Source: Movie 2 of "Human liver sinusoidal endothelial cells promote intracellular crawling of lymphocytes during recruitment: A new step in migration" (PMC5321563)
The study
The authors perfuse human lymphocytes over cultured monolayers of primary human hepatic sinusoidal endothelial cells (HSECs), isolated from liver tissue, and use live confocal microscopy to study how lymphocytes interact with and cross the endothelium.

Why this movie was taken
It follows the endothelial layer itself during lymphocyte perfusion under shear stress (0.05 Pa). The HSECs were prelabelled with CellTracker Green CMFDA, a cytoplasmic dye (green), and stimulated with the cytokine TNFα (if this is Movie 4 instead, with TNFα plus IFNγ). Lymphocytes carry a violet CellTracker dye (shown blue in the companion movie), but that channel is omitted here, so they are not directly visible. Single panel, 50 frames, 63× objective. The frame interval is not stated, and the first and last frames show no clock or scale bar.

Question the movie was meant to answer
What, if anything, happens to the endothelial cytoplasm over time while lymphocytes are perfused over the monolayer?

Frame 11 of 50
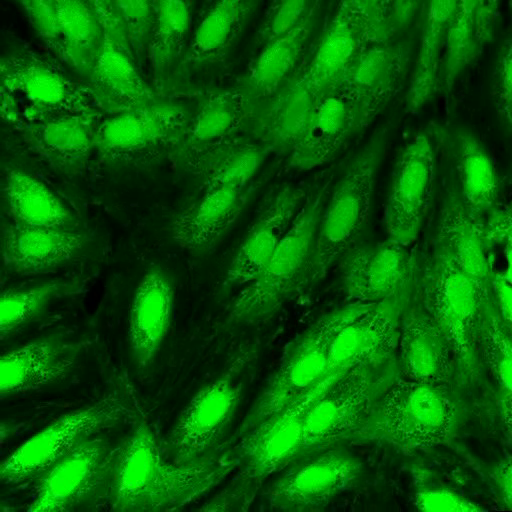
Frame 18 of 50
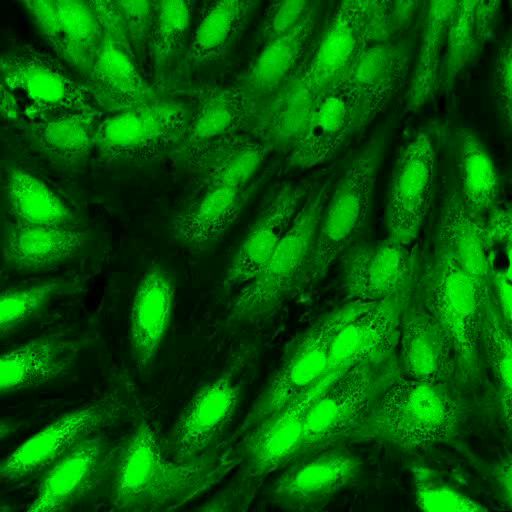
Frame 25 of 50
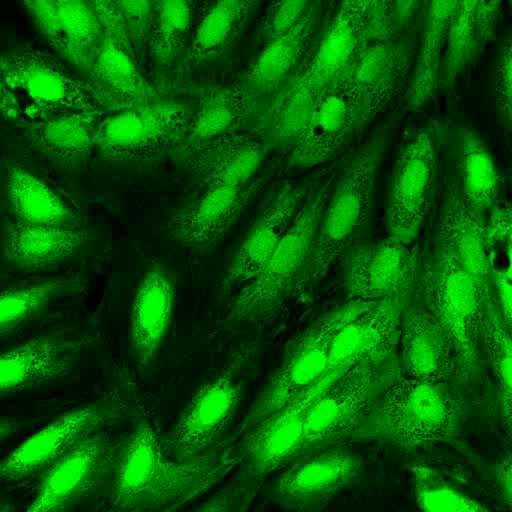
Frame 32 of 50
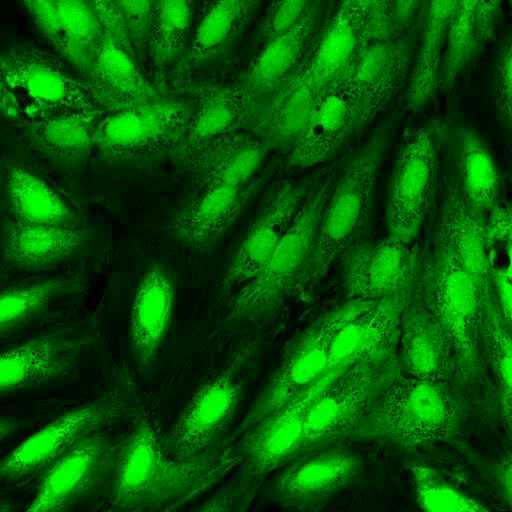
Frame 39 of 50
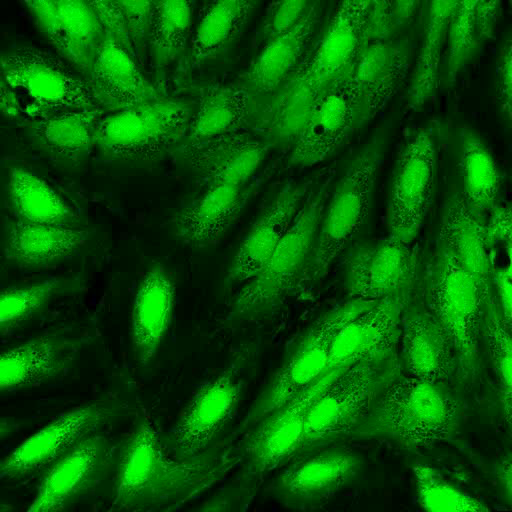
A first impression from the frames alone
Endothelial cytoplasm yields to lymphocytes mainly beside nuclei, briefly and reversibly. The notes measured a CMFDA pocket of about one fifth beside one nucleus that refilled by about frame 14. They also measured a crescent of more than one third that passed from a nucleus to the adjacent cell and partly recovered by frame 50. Each coincided with a lymphocyte in the companion recording. Other lymphocytes crossed a nucleus or a dim lamella with no measurable dimming. The same layer therefore supports both a displacing and a non-displacing encounter under TNFα alone. Inference: the displacing lymphocytes may be squeezing under, between or briefly into cells, while the others crawl on a surface. An alternative is that displacement is only detectable where cytoplasm is thick and bright, beside nuclei.

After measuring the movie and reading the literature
Rare immune-cell pockets in liver vessel cells
In one movie with the inflammatory signal TNFα, two immune-cell encounters opened a temporary dark pocket in the liver vessel cells while most encounters left no visible gap; whether the immune cell was inside, between or beneath the cells could not be tested.

The decisive test, depth, cannot be run: these movies have no z-stack or membrane marker, and no second TNFα-only field was available. What follows is therefore firm about what is seen and tentative about cause.

Lymphocytes were perfused over liver sinusoidal endothelium with green cytoplasm. The companion movie adds the lymphocytes and matches frame for frame.

Both named events are there (2 of 2). In A, a lymphocyte overlapping a nucleus appears beside it at frame 8; green falls to 0.70 of its expected value at frame 9 and refills by frames 13-14. In B, a lymphocyte leaves a nucleus edge in the upper left. Green falls to 0.60 there at frame 45 and to 0.59 in the neighbouring cell at frame 47, partly refilling by frame 50. A bright lymphocyte crosses a nucleus without a gap.

Such events are uncommon. Only 4 of 92 arrival patches contain at least 1% strongly dimmed pixels, and at most 1.5% of arrival pixels in any brightness class dim strongly. With TNFα+IFNγ the same measurement gives 34-60%.

The general pattern is not established. Strong loss is commoner near nuclei (0.7-0.8% of pixels) than far away (0.15%), but few tracks supply it. A site away from large nuclei stays dark to the end while its lymphocyte remains, so brief reversal is not a rule. The idea that thin cytoplasm hides displacement is unlikely, because with IFNγ it is plain in the dimmest cytoplasm.

Several results count against a simple reading. Of 54 dark pockets found without bias, 35 had no lymphocyte, and the 19 that did lie within the extreme of shifted masks (maximum 20 of 500). Event A falls in stage drift, and at frame 9 four of seven stationary lymphocytes dim by 5-12%, which suggests a small focus or intensity step.

The best reading is that the lymphocyte entered the plane of the cytoplasm, between or inside cells (0.55); a dent from beneath seen through a shifted focal plane is a serious rival (0.35).

The paper largely anticipates this: TNFα caused minimal disruption, with very few lymphocytes inside cells, roughly 9% in Fig. 2D. Only the Movie 2 legend, 'undisturbed', is too strong. Cell-to-cell displacement is shown with IFNγ in Fig. 6. One candidate under TNFα alone is what is left as new. Figs 1, 3, 5, 7 and 8 were not viewed.

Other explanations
1. Lymphocyte beneath the cell dents it and the focal plane cuts the dent: 0.35. For: in A, blue overlaps the nucleus before and after; drift is largest at f7-12 and sharpness falls; at f9 field mean green falls from 93.3 to 90.4, and 4 of 7 stationary lymphocytes dim by 5-12% in blue, 2 are flat and 1 brightens, so a small focus or intensity step is likely. Against: the pocket loses 30% against a few per cent in its ring, and other arrivals at f7-16 show little mean change. B passes between cells. Codec keyframes may explain part of the sharpness change (inference).
2. Passage through a cleft without entry: a sub-case of the best explanation, about 0.3 of the total. For: A moves through the cleft between adjoining nuclei at f11-12; B starts at a border. Untested.
3. Displacement is only visible in thick bright cytoplasm: below 0.1 as the whole account. Against: with IFNγ, 44.7% of arrival pixels in the dimmest bin and 48.4% beyond 20 px from nuclei show it; in TNFα alone the two dimmest bins give 0.2% and 0.1% of 27,566 pixels (controls 0.31% and 0.03%). Comparable imaging depth is assumed.
4. Unrelated dark pocket, bleaching or display artefact: about 0.05 for A and B. For: 35 of 54 pockets have no lymphocyte. Against: A and B follow the lymphocyte and are ring-normalised.

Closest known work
Nearest opened: PMC5321563, the source paper. Same cells, dye and kind of displacement; low-rate intracellular migration under TNFα alone is quantified and cell-to-cell crawling is shown with IFNγ. Left as new: one candidate live cell-to-cell displacement (event B, n = 1) under TNFα alone.
Not opened, search abstracts only: PMC5810271 (T cells crawling beneath endothelium; an attempt to open it came after calls ran out), PMC8437435 (junctional protrusions as neutrophil crossing sites), PMC8121105 and PMC11196655 (paracellular and transcellular routes elsewhere). The search outside the source paper is therefore shallow.

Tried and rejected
Preference for sites beside nuclei: not established. Strong-loss arrival pixels: 15/7,032 over nuclei, 113/14,615 at 0-8 px, 192/25,640 at 8-20 px, 29/19,026 beyond 20 px. The excess comes from few tracks, pixels are not independent, and the nuclear mask is approximate.
Brief reversal as a rule: rejected. Lymphocyte site (166,71), away from large nuclei, falls from 63 to 44 at f27-30 and stays at 38-45 to f50 with the lymphocyte present. Site (40,66) falls from about 82 to 59-62 at f13-15 and is 73 at f17 when blue has gone. So more than the two named events may displace. Sites (297,308) and (306,310), in a dim debris-strewn gap, were not interpreted.
Blue intensity as a depth cue: dim and bright arrivals gave the same mean loss.
My first reading that stationary lymphocytes show no common step at f9 was wrong: 4 of 7 dim. I raised the focus rival accordingly.
Time-shift null: weak, because lymphocytes linger. Tracking every individual lymphocyte by hand was not done.

